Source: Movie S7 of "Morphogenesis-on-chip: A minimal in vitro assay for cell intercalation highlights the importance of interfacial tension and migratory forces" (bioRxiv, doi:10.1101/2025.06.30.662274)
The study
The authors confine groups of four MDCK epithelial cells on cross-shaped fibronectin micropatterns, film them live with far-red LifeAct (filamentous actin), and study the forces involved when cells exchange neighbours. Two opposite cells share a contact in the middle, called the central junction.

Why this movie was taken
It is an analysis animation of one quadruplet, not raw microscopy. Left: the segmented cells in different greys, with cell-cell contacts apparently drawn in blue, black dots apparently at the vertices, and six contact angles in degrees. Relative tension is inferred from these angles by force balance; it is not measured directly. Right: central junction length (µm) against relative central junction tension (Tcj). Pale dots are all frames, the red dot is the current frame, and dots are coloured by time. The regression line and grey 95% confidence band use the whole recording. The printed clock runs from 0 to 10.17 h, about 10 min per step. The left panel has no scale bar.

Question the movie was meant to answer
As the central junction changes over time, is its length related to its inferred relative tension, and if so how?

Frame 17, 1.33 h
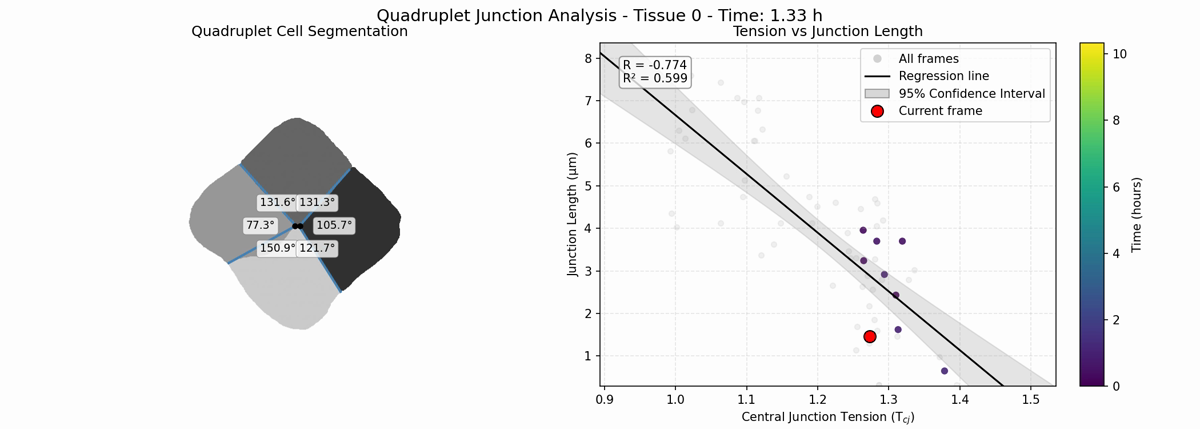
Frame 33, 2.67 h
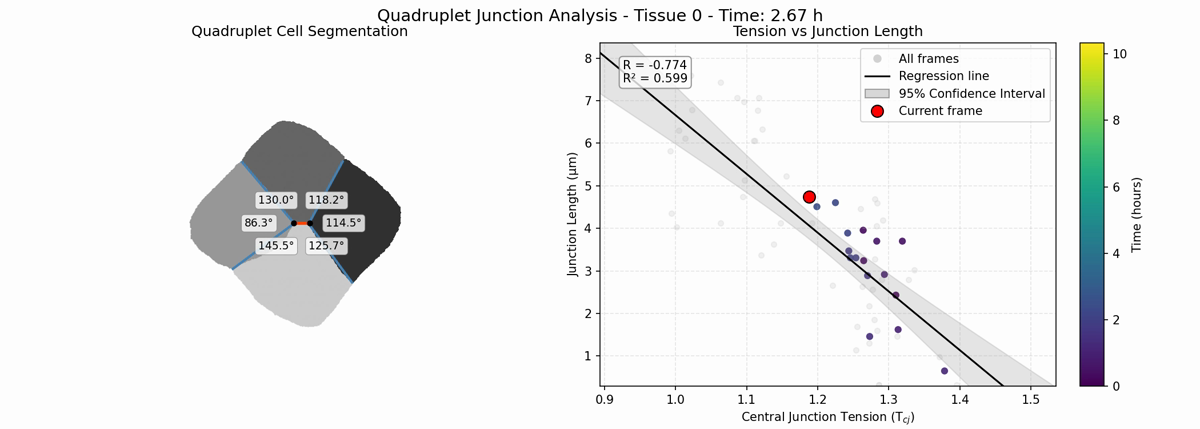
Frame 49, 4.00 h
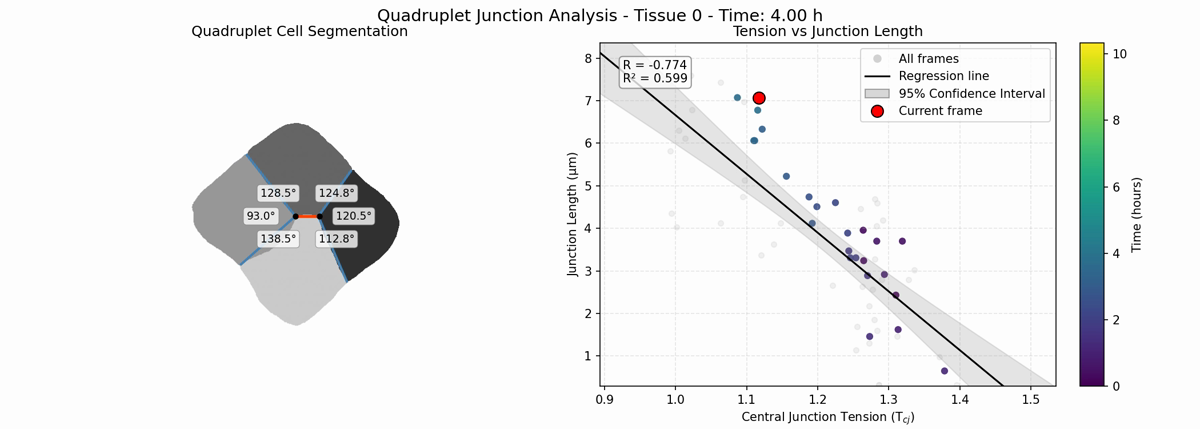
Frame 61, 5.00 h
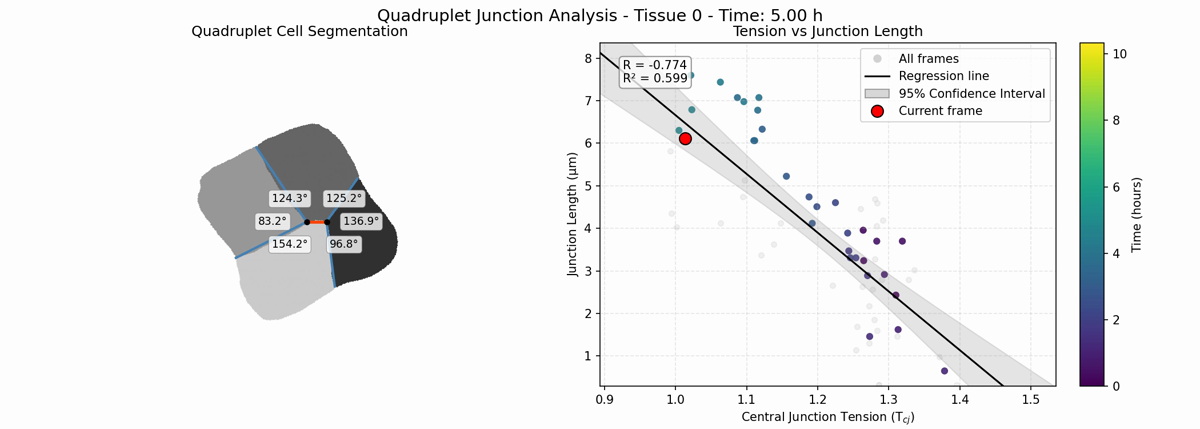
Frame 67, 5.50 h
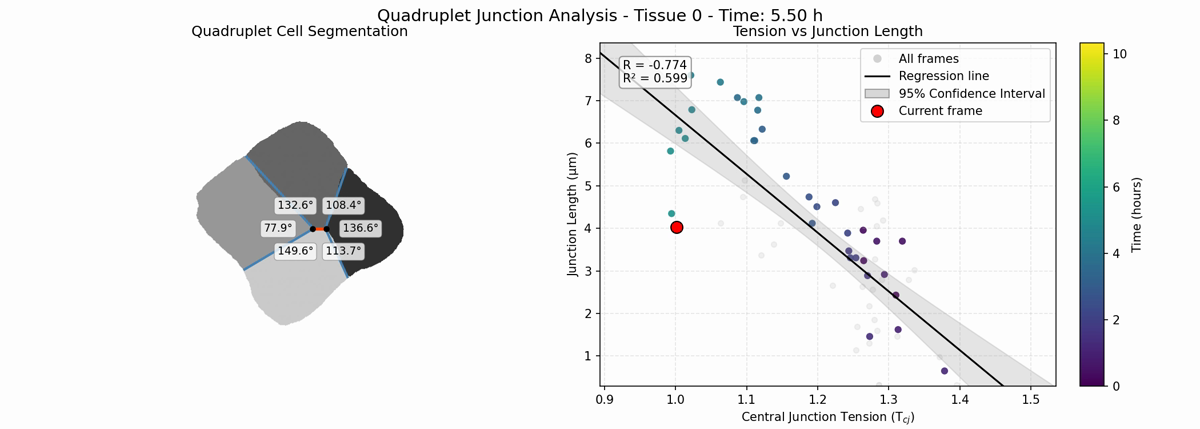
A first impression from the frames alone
The length-tension loop runs in the dissipative direction, with the tension minimum arriving after the length peak. The notes report a loop but not its direction. At matched lengths, inferred tension is higher while the contact lengthens than while it shortens: about 1.11 against 1.01 near 6 µm, and about 1.2 against 1.0 near 4 µm. Length peaks at 4.50 h, but tension bottoms at about 0.99 only around 5.17-5.50 h, roughly 40-60 min later. In mechanics, higher tension during extension than during retraction means net work is done on the element, as for a viscoelastic contact stretched by its surroundings. A motor-driven contact doing net work would circulate the other way. My inference is that outside forces (traction, or cells drawing back) may drive this contact, with cortical tension following late. The tension is relative, so the sign of the real work is not proven.

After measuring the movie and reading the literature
Apparent work loop depends on the reference contacts
In one four-cell group, the inferred tension of the central contact is higher while it lengthens than while it shortens, but the loop runs in opposite directions at the two ends of the contact, so it cannot show whether outside forces or the contact's own motors drive the change.

As two neighbouring cells widen and then give up their shared contact, its inferred relative tension does not retrace its path. From 1.33 to 7.00 h the contact lengthens to 7.59 µm at 4.50 h, while the tension reaches its minimum, 0.993, at 5.17 h. At 6 µm it is 1.13 during lengthening and 1.01 during shortening. The signed loop is +0.55, beyond read-out noise (SD 0.05) and an assumed 4-degree angle error (SD 0.15). The first reader's numbers and direction are essentially right, for one loop in one quadruplet.

The mechanical meaning is not supported. The tests that would settle it, absolute tension and traction in many quadruplets, could not be run. The plotted tension is a formula of six angles, with the five tensions forced to sum to five; applied to the printed angles it returns the plotted values to 0.002. The contact has one tension but two ends. Against the right-hand side contacts the loop is +1.12, with its minimum after the length peak. Against the left-hand ones it is -0.55, with its minimum before the peak. Movie S6 splits in the same way, -0.25 and +1.19. So in 2 of 2 quadruplets tested, direction depends on which neighbours serve as the ruler.

Several results weaken this. The left-hand reversal is only about 1.6 SD (negative in 94% of noise draws), and it comes from the upper-left contact alone; 3 of 4 side contacts give positive loops. With outer ends fixed, the observed vertices still give +0.32. Curved-contact angles keep all the signs, though they cut the best cross-correlation delay from 60 to 10 min. The stretched-contact reading is therefore unproven rather than excluded.

What is seen in the cells is one-sided. While the contact shrinks, the right cell's angle stays wide at first and its two side contacts swing; the junction shifts about 10 µm relative to the outer ends. That migration or retraction drives this is inference.

The loop is also a single cycle: a slow residual unrelated to length gives loops this large in 14-25% of draws. The pooled sign repeats in 1 of 2 other quadruplets; Movie S8 is mixed, without a length-tension anticorrelation in my measurement.

The paper plots these data but, in the passages searched, discusses only the anticorrelation. Curved-edge force inference already warns that angles matter and scale is external. What remains is a caution: check both vertices before reading work from an inferred-tension loop.

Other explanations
1. Externally stretched viscoelastic contact with late cortical tension (first reader). For: pooled sign positive and 40 min lag in S7; 3 of 4 side contacts agree in sign; S6 pooled sign agrees. Against: opposite sign against the left contacts in S7 and one end in S6; mixed in S8; the best cross-correlation delay falls from 60 to 10 min with curved-contact angles (-0.81 against -0.80 at zero lag), although the tension minimum stays late at 5.33 h. About 15%; not excluded. The decisive test, calibrated tension with traction, could not be run.

2. Chance slow drift in geometry with no fixed phase to length. For: null fractions 0.14-0.25; S6 chord tension mainly falls with time (r = -0.85, against -0.14 with length); S8 mixed signs. Compatible with the kept explanation, and not separable from it with three quadruplets.

3. Measurement noise. Rejected for the pooled loop (3.6 to 10 SD), not firmly for the left-vertex reversal (1.6 SD).

4. Straight-chord angles. Fitted contact directions differ from chords by up to 25 degrees at the lower-left contact. The pooled loop survives and the cross-correlation lag mostly does not. Contributes to the lag only.

5. Topology flips at 1.17 and 7.17 h. The display re-rotates there, but both lie outside the analysed window.

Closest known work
Nearest opened: the source preprint 10.1101/2025.06.30.662274, same recording and the time-coloured scatter. Left as new is only the signed loop, its sign per vertex, and the caution against reading work from it.

PMC4055627 CellFIT (opened at passages): curved-edge force inference; small angle differences alter tensions, scale is external, and traction can violate its assumptions. Same: why an inferred tension is fragile. Differs: the passages read show no time loops.

PMC10156166 (opened at passages): active T1 model with viscoelastic junction, external load and tension-dependent myosin. Same: ingredients of the first reader's reading. Differs: theory; I saw no measured length-tension loop in the passages read.

Not opened, search results only: PMC6787039 (force inference validation), PMC5703647 (myosin and junction length fluctuations), PMC11500814 (tension remodelling with memory in a vertex model), PMC7033729 (optical junction tension), PMC5495204 (tendon work loops where indirect estimates give implausible net-work signs).

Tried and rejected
The first red-dot tracker merged the legend marker with the data; redone.

T from extracted line ends had rms error 0.03, so the printed angles (rms 0.002) were used for sign tests and the line ends only for the geometric decomposition.

Positive controls: my lengths against the plotted dots gave |r| 0.9995 in S6 and 0.97 in S8. S8 pixels are coarse, so its loops are weak evidence. Its excursions were +2.47 (permutation SD 1.88), -3.09 (1.35), +0.23 (0.85) and -1.37 (1.68) px x tension units, with length-tension correlations of -0.04, +0.32, +0.01 and +0.20. So S8 did not even show the paper's anticorrelation in my measurement.

S6 by excursion: +0.52 then -0.03 with chords, +0.36 then +0.11 with near-vertex directions. Its chord lag was best at 60 min (r -0.46), but zero with near-vertex directions (r -0.60).

Main-movie contact directions are fitted around the angle labels and are approximate near the vertices.

Not run: per-vertex loops in S8, traction against loop phase in S8, a slow-drift null for single-vertex loops.

